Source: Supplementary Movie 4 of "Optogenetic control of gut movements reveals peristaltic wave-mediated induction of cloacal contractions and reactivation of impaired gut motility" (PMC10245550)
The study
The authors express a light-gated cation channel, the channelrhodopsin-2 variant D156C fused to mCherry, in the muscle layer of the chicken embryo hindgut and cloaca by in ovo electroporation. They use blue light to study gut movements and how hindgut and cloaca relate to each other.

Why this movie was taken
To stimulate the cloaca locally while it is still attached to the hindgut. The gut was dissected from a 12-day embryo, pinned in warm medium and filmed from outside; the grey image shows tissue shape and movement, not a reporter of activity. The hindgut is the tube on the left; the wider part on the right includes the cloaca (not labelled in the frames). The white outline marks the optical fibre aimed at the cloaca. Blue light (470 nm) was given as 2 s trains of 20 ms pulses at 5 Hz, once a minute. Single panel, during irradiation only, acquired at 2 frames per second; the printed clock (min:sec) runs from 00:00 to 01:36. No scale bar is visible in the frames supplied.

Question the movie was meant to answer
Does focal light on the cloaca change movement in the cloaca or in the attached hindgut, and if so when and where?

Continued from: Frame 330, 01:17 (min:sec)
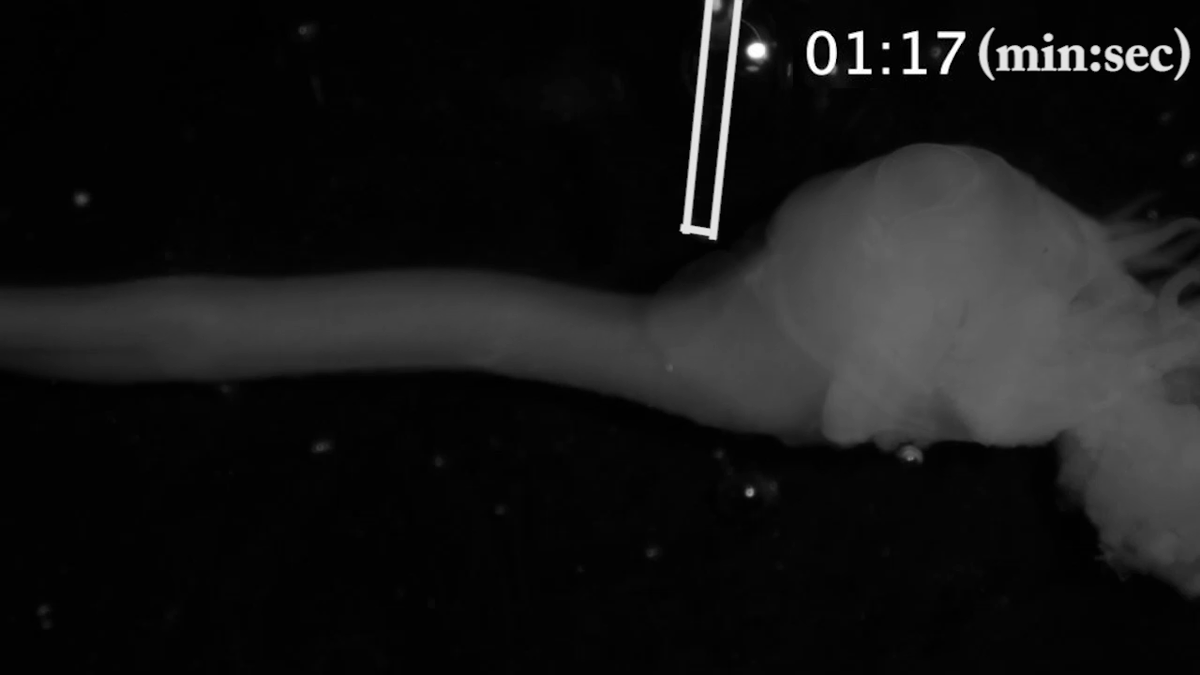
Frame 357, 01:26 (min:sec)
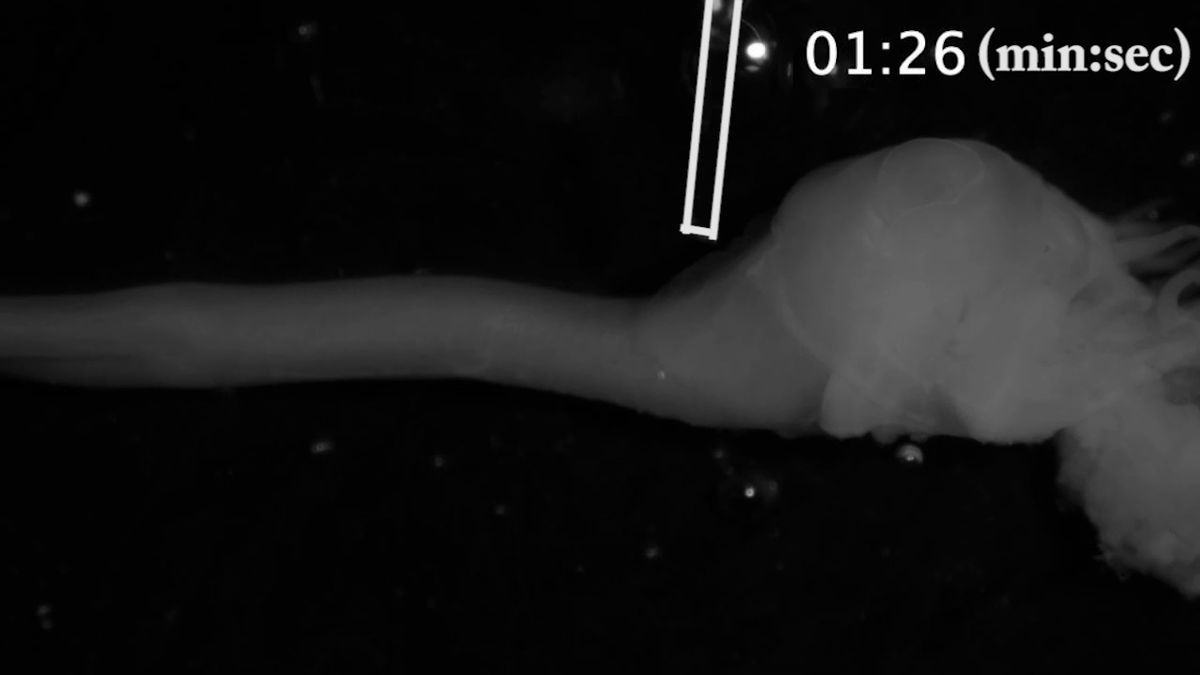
The cloacal neck is finishing most of its second relaxation, about 14 seconds after the light ended, and it slows as it did after the first train. The neck's pale spot moves farther from the dome and downward, mainly before about 01:22, then only creeps, while the crease at the hindgut junction softens. The early part ran ahead of the first recovery: the hindgut was half way back about three and a half seconds after the light, against five the first time. By now the two courses have nearly converged. The earlier stimulation therefore seems to have shortened the hold and early decay, while the slow tail, perhaps elastic settling with residual tone, changed little. Two responses are too few to call this a trend.

The hindgut sinks with the neck, both edges together, and keeps nearly the same width. It still forms no constriction ring in view, so two trains have now moved it without a visible peristaltic wave.

The dome's top and underside rise slightly, mostly early on, and its surface folds become clearer. The cloaca is therefore probably tilting back toward its resting pose as traction fades, rather than contracting afresh.

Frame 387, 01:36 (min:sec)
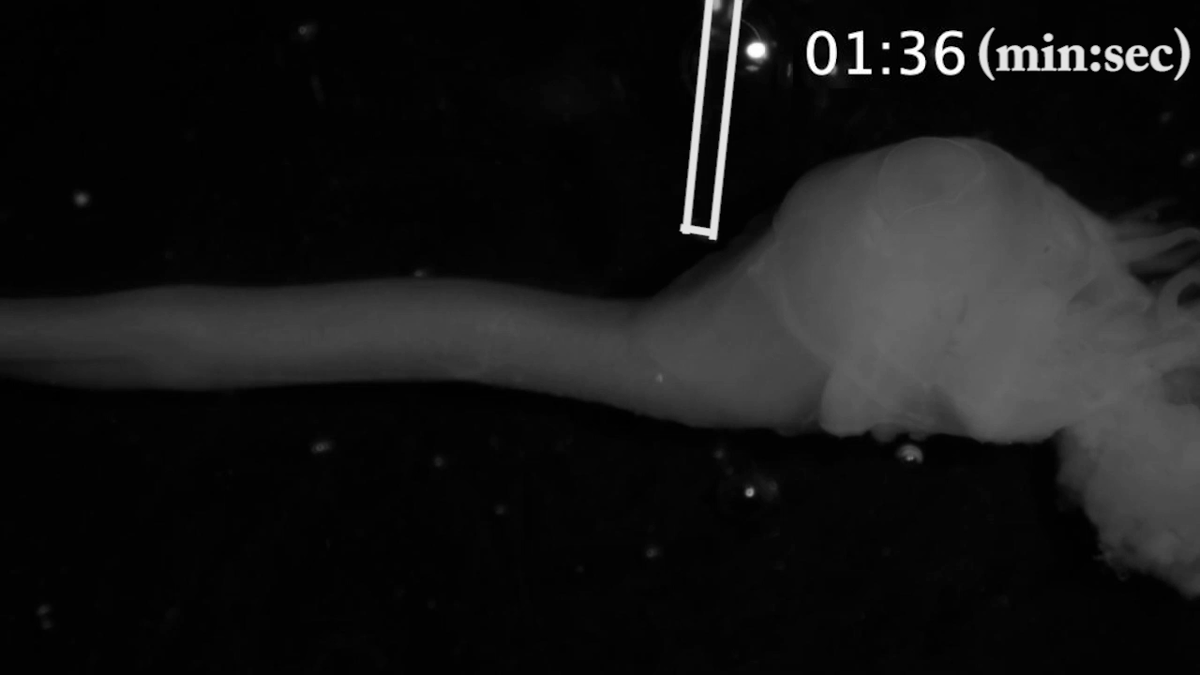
The cloaca and hindgut are creeping through the tail of the second recovery, with no new contraction. Over ten seconds the neck's pale spot sinks only slightly. The hindgut settles with it, both edges together, uncovering the same stationary speck above it that emerged after the first train, while the dome barely rises and keeps its shape. Fading residual tone and elastic settling fit this; shape cannot show whether D156C channels remain open.

Twice, then, light at the cloaca was followed about a second later by a local contraction that outlasted it and relaxed over roughly ten seconds. The hindgut was displaced each time, but no constriction ring has formed in view by 24 seconds after the second train. Mechanical traction explains that displacement most simply. This does not exclude electrical or nervous coupling, which might stay below threshold, act beyond the view or need longer, and only unlit or channel-free controls could firmly attribute the contraction to the channel.

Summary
Smooth muscle in the cloacal wall contracts when depolarisation admits calcium and activates myosin; shortening there also pulls on the attached hindgut. Both were still until the first train (about 00:10–00:12). Roughly a second after onset, the neck beneath the fibre shortened, to about half its length on the fibre-facing side but only about a tenth less on the other. A crease formed at its hindgut junction, the dome sank and tilted, and the hindgut rose and slid toward the cloaca. The neck held its shortest length from about 00:13 to 00:15, then yielded, mostly by about 00:23, leaving slow creep. The second train (about 01:10–01:12) evoked the same sequence: onset near 01:11 and peak near 01:13. It relaxed sooner, with the hindgut half way back in about 3.5 seconds after the light instead of 5. Slow D156C closing and slow loss of calcium and active myosin could both explain the persistence. The visible hindgut thinned by only a few per cent through its middle, slid as nearly one piece and formed no travelling ring, evoked or spontaneous. Its far-end widening came from a second strand, possibly a caecum, rolling into view beside a main strand of constant width. Passive traction explains its movement most simply; in earlier work on day-12 guts, cloacal contractions likewise drew the hindgut with them (PMC8874353).

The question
Partly answered. Light aimed at the cloaca was followed twice by local contraction of the neck beneath the fibre, about one second after onset (00:10–00:12 and 01:10–01:12, against rest at 00:00–00:10 and 01:03–01:10). No hindgut wave arrived first, unlike the usual spontaneous cloacal contraction (PMC8874353). The attached hindgut moved at the same time but showed no peristaltic ring by 00:48 or 01:36. The movie thus shows a repeatable cloacal response and hindgut displacement, but not a propagated hindgut contraction. It cannot exclude signalling that is subthreshold, delayed or outside the view, or longitudinal shortening. In the study's recording of an isolated cloaca, movement also followed each of three trains and was absent before light, so the hindgut is not needed for a light response. Two trains without an unexpressing cloaca as control cannot prove the channel is responsible, and the unlabelled neck could include terminal hindgut.

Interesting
First, a crease repeatedly forms where the neck meets the hindgut. It pinches the tube by about a tenth and does not travel. It could mark a boundary in muscle coupling or orientation, or merely the edge of expression or illumination, or passive buckling. I am sure of the crease, unsure of its cause. Mapping mCherry, calcium imaging and moving the fibre across the junction would test this.

Second, the top of the dome keeps narrowing as the neck begins to relax (about 00:12–00:17 and 01:12–01:14), with almost no gain in height. Dome muscle may contract later or longer, though tilt or displaced fluid is equally possible. Confidence is low to moderate; side-view imaging with calcium and luminal pressure recording could separate these.

Third, the second contraction was held more briefly than the first although it lifted the hindgut as far. Calcium channel inactivation, potassium current or incomplete channel recovery might shorten it. I am fairly sure of the difference, but two responses are not a trend; a longer series with varied rest intervals would test it. The dome and hindgut also settle slightly lower after the first response. Contraction lifts the hindgut, so residual tone would leave it higher; slipping or sagging on the pins is the likelier cause.

